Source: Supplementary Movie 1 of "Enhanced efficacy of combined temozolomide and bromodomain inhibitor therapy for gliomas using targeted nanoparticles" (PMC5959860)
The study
The authors make liposome nanoparticles carrying different surface ligands, inject them into the veins of mice, and use intravital imaging through a cranial window to examine whether they pass from brain vessels into the surrounding tissue, in mice with and without brain tumours.

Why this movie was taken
It is a control for the window surgery, in which the skull is thinned with a drill until the dura is exposed. The mouse has no tumour; its strain is not stated for this movie. 70 kDa FITC-dextran, a green fluorescent dye, was injected intravenously, and brain microvessels were imaged by multiphoton microscopy (25x water objective, 840 nm excitation) immediately after surgery. Green reports the dextran. There is a single panel of 30 frames, with no clock or scale bar visible in the frames supplied. The supplement calls it a real-time video, but the frame interval is not given; the view differs between the first and last frames, and whether focus was changed is not stated.

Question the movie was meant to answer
After the window surgery, where is the injected dye found relative to the brain vessels, and does its distribution change during the recording?

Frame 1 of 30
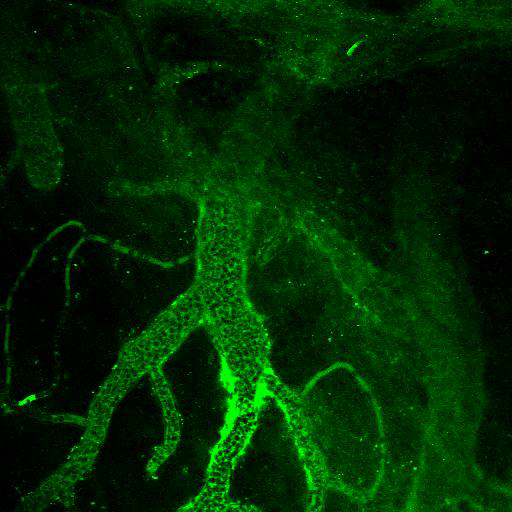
The system is the microcirculation at the brain surface, where branching, probably pial, vessels connect with capillaries that supply the cortex. Endothelial cells sealed by tight junctions, with pericytes and astrocyte endfeet around the parenchymal vessels, form the blood-brain barrier. In healthy brain, 70 kDa dextran is too large to pass this barrier in quantity and stays in plasma, so dye spreading into tissue would suggest that thinning the skull had injured the vessels. That is what this control probes.

At this moment most of the sharply resolved dextran is intravascular. Red blood cells exclude it, so they crowd the wide trunk and its branches as dark cells in a mesh of labelled plasma, while dark gaps in the thin capillary loops fit red cells passing in single file. One frame cannot show whether blood is moving. Tissue between the lower branches is largely dark, arguing against widespread leakage there.

Dye is not uniform, however. Intense patches line the walls near the trunk's lower fork; these could be local leakage, dye held in the perivascular space, uptake by perivascular macrophages or plasma collected at the wall. The haze above and beside the trunk may be out-of-focus vessels or dura, or dye already outside vessels. Whether either spreads will help separate these possibilities.

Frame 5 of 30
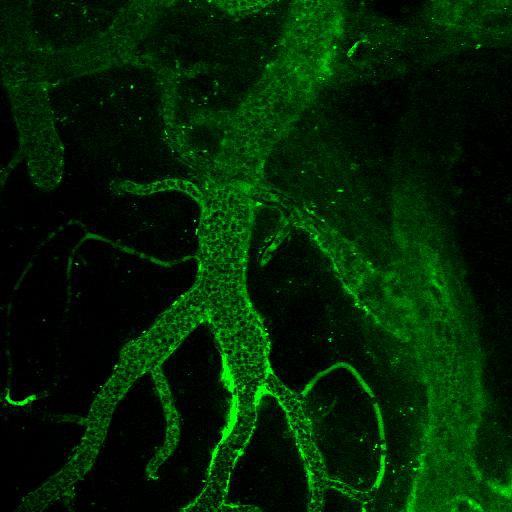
The vessels still hold the dextran in plasma, and the tissue gives no sign of filling with dye. Much of the earlier haze was out-of-focus vasculature: the trunk's upper continuation now has distinct edges and a red-cell mesh, and the side branch reaching toward the wide neighbouring vessel is clearer. Because these vessels sharpen while the capillary loop on the trunk's other side fades, the focal plane has probably shifted, so the darker tissue between vessels need not mean dye was cleared.

The intense wall patches at the lower fork shrink to narrower strips instead of spreading outward. That weakens the idea of an expanding leak, but plasma at the wall, dye in the perivascular space or uptake by wall-associated cells remains possible, and the focus change limits the comparison.

Blood is moving. In the capillary loop beside the fork, one dark red-cell gap travels steadily away from the fork, covering about four red-cell spacings over these frames, while a second gap farther round stays put and may be a stuck cell. In the middle branch, red cells move about two spacings per frame away from the fork, whereas the trunk's pattern changes too much between frames to follow. Without the frame interval, speed cannot be judged.

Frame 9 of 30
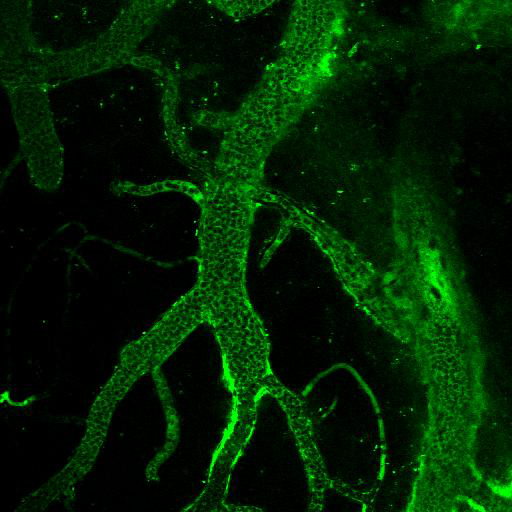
Blood is slowing in several vessels at once, and the dextran stays in plasma. Red cells in the trunk can now be followed toward the fork: they cover about three and a half red-cell spacings per frame near frame 7 and about three by frame 9. The middle branch slows more, from about one and a half spacings to about half a spacing. Cells in the wide neighbouring vessel, now sharp enough to resolve, run opposite to those in the trunk and drop to a small fraction of a spacing per frame. In the capillary loop the travelling gap still moves away from the fork, in shorter steps. Round cells resolved in wide vessels fit slow flow, because brisk flow would often smear them during scanning.

Focus is still changing: the neighbouring vessel and upper trunk sharpen while the capillary loop on the trunk's opposite side fades.

Two areas brighten step by step: the upper trunk's outer margin and a patch over the neighbouring vessel with dark oval gaps. Cell-poor plasma inside the lumen, dye at the wall, or cells coming into focus would all fit. Haze beside the upper trunk rises slightly and then levels off, without a front advancing from the wall; elsewhere the tissue darkens.

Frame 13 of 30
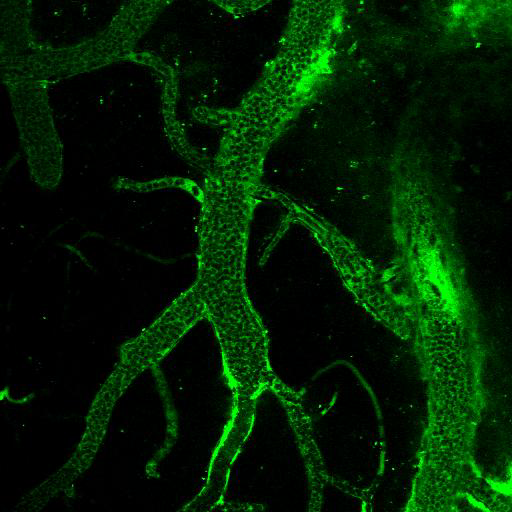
The slowing continues through the network. Trunk red cells now advance only about one and a half spacings per frame toward the fork, half their earlier step; cells in the left and middle branches also slow, and those in the neighbouring vessel have almost stopped. In the capillary loop, the travelling gap moves only about one more spacing. Vessels slowing together point to falling driving pressure or an upstream obstruction more than to a clot in one branch.

The patch along the upper trunk brightens and lengthens downstream inside the vessel's outline, where a red-cell mesh was visible before, while the outer edge stays put. This favours plasma emptying of red cells within the lumen over dye escaping through the wall. At the mouth of the small branch opposite the side branch, a bright plug of plasma appears and a single red cell moves into it from the trunk. The neighbouring vessel's patch grows too.

In the side branch's narrow stretch, parallel lines along the axis hold their place, so they may be wall layers or steady streams; they do not by themselves show speed. The tissue between trunk and neighbouring vessel does not fill with dye, which argues against broad barrier failure at this depth.

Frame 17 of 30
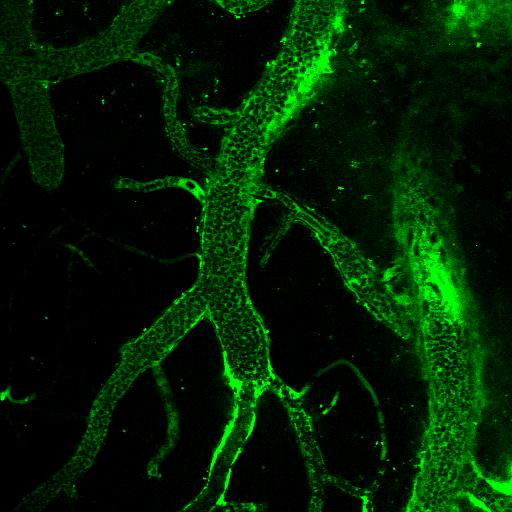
Plasma and red cells are separating inside the upper trunk as its flow slows. The bright strip along the outer side spreads downstream over more than half as much vessel again, replacing the red-cell mesh while the vessel's outer edge stays in place. Small fixed specks in the tissue keep their contrast over these frames, so refocusing no longer explains such growth well. Cell-poor plasma in the lumen fits better than dye moving through a perivascular sleeve; settling or clumping of slow red cells could produce it.

Trunk cells still move toward the fork, but by little more than one spacing per frame, and by about half a spacing just above the fork. The neighbouring vessel is almost at rest. In the capillary loop, the travelling gap turns round and moves about two spacings back toward the fork, as would happen if the pressure difference across the loop reversed.

In the small branch opposite, the dark oval moves from the mouth into the plasma plug and then nearly stops, so it is a slow blood cell, not one lodged from the start. At the wide end of the side branch, red cells shift briefly toward the neighbouring vessel while the narrow lanes hold still.

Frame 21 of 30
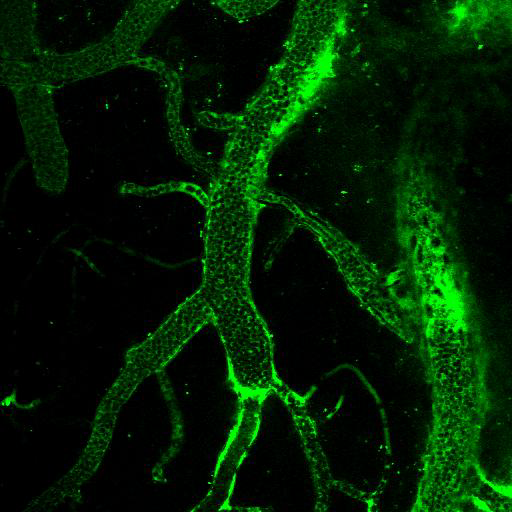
Blood above the middle branch is coming to rest as a collar of cell-poor plasma fills that branch's mouth. The two bright patches join across the mouth early in the interval, where a red-cell mesh was visible before, and the bridge persists with red cells lined up along its upper edge. Cells just above it slow from about half a spacing per frame to almost nothing, and the texture inside the middle branch stops moving. Plasma left behind by slow or settling cells fits best; a clot or narrowed mouth could contribute. A leak would not be expected to displace red cells from the lumen, and no halo enters the dark tissue.

The trunk slows to just over half a spacing per frame. The neighbouring vessel now reverses: its cells start to move slowly in the same direction as the trunk's, and its bright patch opens into a network around dark, rounded red cells. In the capillary loop, the returning gap also stops.

The upper trunk's strip lengthens further inside the vessel's outline. In the small opposite branch, the dark cell stretches slightly but stays in the plug, and smaller cells follow it in from the trunk.

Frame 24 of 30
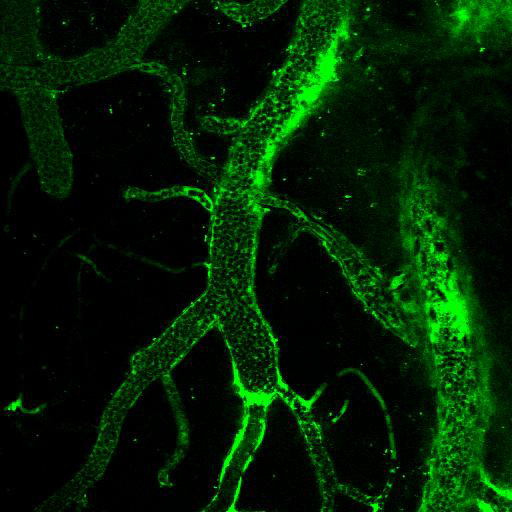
Red cells just above the fork have now stopped, while those higher in the trunk still creep down at less than half a spacing per frame. The plasma collar stays in the middle branch's mouth without widening or sending dye into tissue. Along the upper trunk, the cell-poor strip brightens and reaches almost to the side branch's mouth. It stays inside the vessel's edge, bordered by red cells and enclosing a few dark ones, as plasma in the lumen would be; the neighbouring tissue does not fill.

The wide neighbouring vessel keeps moving slowly in its reversed direction, opposite to that seen early on. This suggests that pressure differences across the network have shifted, though the movie cannot say why.

In the capillary loop, the plasma-filled stretch beside the fork lengthens and the dark gap beyond it shifts away from the fork. The gaps farther round do not move, however, so blood is not passing through the whole loop as one column; local rearrangement or a slight tilt of focus is as likely. The whole network shifts together, probably tissue drift rather than vessel movement.

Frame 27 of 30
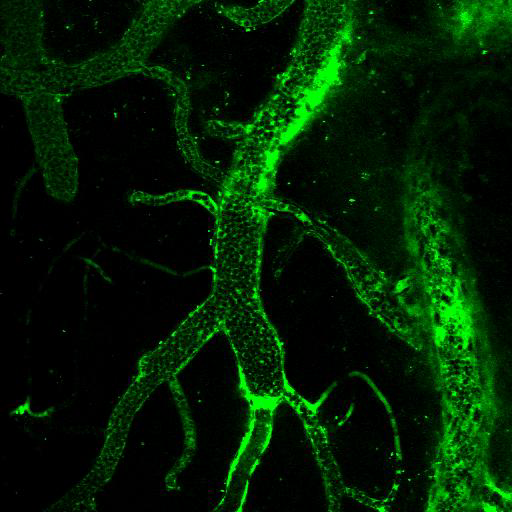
The circulation is close to standstill, and the dextran remains in plasma. Trunk red cells creep by about a quarter of a spacing per frame, and those above the fork stay still against the plasma collar.

The strip in the upper trunk widens inward to roughly a third of the vessel's width and reaches the side branch's mouth. Its lumpy look comes from dark, red-cell-sized holes, so it is cell-poor plasma with a few trapped cells, not a smooth coating on the wall. The same separation shows at the start of the side branch, where bright plasma segments now lie between single cells in place of the fine lanes. In the neighbouring vessel, red cells mix into the bright patch as the reversed flow carries them along at about a quarter of a spacing per frame.

In the capillary loop, the dark gap nearest the fork moves slightly farther away, but the gaps beyond it remain where they were. That does not support passage of blood through the loop. No spreading halo enters the tissue, so broad barrier failure still looks unlikely at this depth, although almost stagnant blood also delivers little fresh dye to test it.

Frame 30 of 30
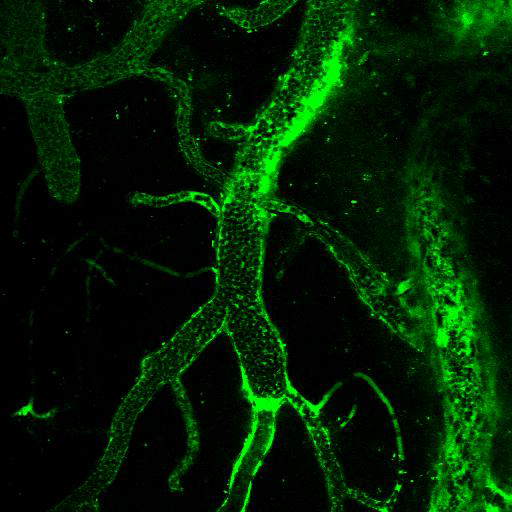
At the end of the recording blood in most of the followed vessels is almost at rest, with the dextran still in plasma and the tissue between vessels dark. Trunk red cells move only about a sixth of a spacing per frame, and those above the fork do not move. Endothelial barrier function at this depth looks largely preserved, but the last frames test it weakly because little fresh plasma is arriving. The unknown frame interval leaves the duration open.

The plasma strip in the upper trunk has stopped lengthening and barely widens, and the collar in the middle branch's mouth is unchanged. Both now lie beside almost stationary cells, as expected if plasma separated from red cells while flow failed; why flow failed is not shown. The neighbouring vessel still creeps in its reversed direction, and its bright patch keeps breaking into a mesh around red cells. None of these areas sends a halo into tissue. A small contained leak cannot be excluded, but nothing here requires one.

In the capillary loop, the gap nearest the fork shifts only slightly and the others stay still, so the blood in the loop is effectively stalled.

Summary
Endothelial cells joined by tight junctions normally hold 70 kDa dextran in plasma, while red blood cells exclude it and show as dark cells. The dextran stays in the vessels while blood flow fails. Over the first ten or so frames the focal plane shifts: haze resolves into the upper trunk and neighbouring vessel, and other capillaries fade. Trunk red cells run toward the fork, covering about three and a half red-cell spacings per frame near frame 7, one and a half at frame 13, just over half at frame 21 and about a sixth at frame 30. The middle branch stops by about frame 18 and the lower trunk by frame 24. The neighbouring vessel first flows opposite to the trunk, nearly stops between frames 10 and 18, then creeps the other way. Blood in the capillary loop beside the fork moves out, turns back after frame 13 and stalls by frame 20. As flow slows, cell-poor plasma separates inside the lumen: a strip lengthens along the upper trunk, and a collar fills the middle branch's mouth at about frames 17–18.

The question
Nearly all sharply resolved dextran lies inside vessels throughout, and no halo spreads into tissue. Tissue signal is steady from about frame 12, with a faint, steady haze left beside the upper trunk. The distribution does change, but mostly within vessels: the bright strip replaces a red-cell mesh inside an unmoved outer edge, encloses red-cell-sized holes, and grows while fixed tissue specks keep their contrast. Plasma separation therefore explains it better than leakage or refocusing. The earlier fork patches and the bands along the middle branch are less certain. Broad barrier failure looks unlikely at this depth, but slow blood at probably low pressure is a weak test of leakage, small contained leaks cannot be excluded, and one animal without an unoperated comparison cannot show that surgery caused no injury.

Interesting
First, flow nearly stops in several vessels together, although one vessel on the trunk's opposite side keeps moving. In other anaesthetised or awake mice, surface blood runs at millimetres per second, with arteriole and venule means of 5.6 and 2.4 mm/s in one study [PMC10362155]. Falling arterial pressure, anaesthesia, an upstream obstruction or pressure on the brain surface could be responsible. Confidence is high in the slowing, low in the cause. Blood pressure, heart rate and line scans would separate these.

Second, why plasma separates. Human red cells aggregate and settle when shear is low [PMC7846779]; whether mouse cells do so here is a guess. A clot could explain the collar instead. Confidence is high that the upper strip is in the lumen, moderate for the collar. Platelet, fibrin and wall labels with z-stacks would help.

Third, a short, hooked structure at a bend of the capillary loop opposite the fork stays much brighter than the fading loop from frame 9 to frame 30. It could be a stalled, plasma-filled segment or a perivascular macrophage holding dye. Confidence in either is low. Macrophage and endothelial reporters, plus a second dye injection, would separate them.

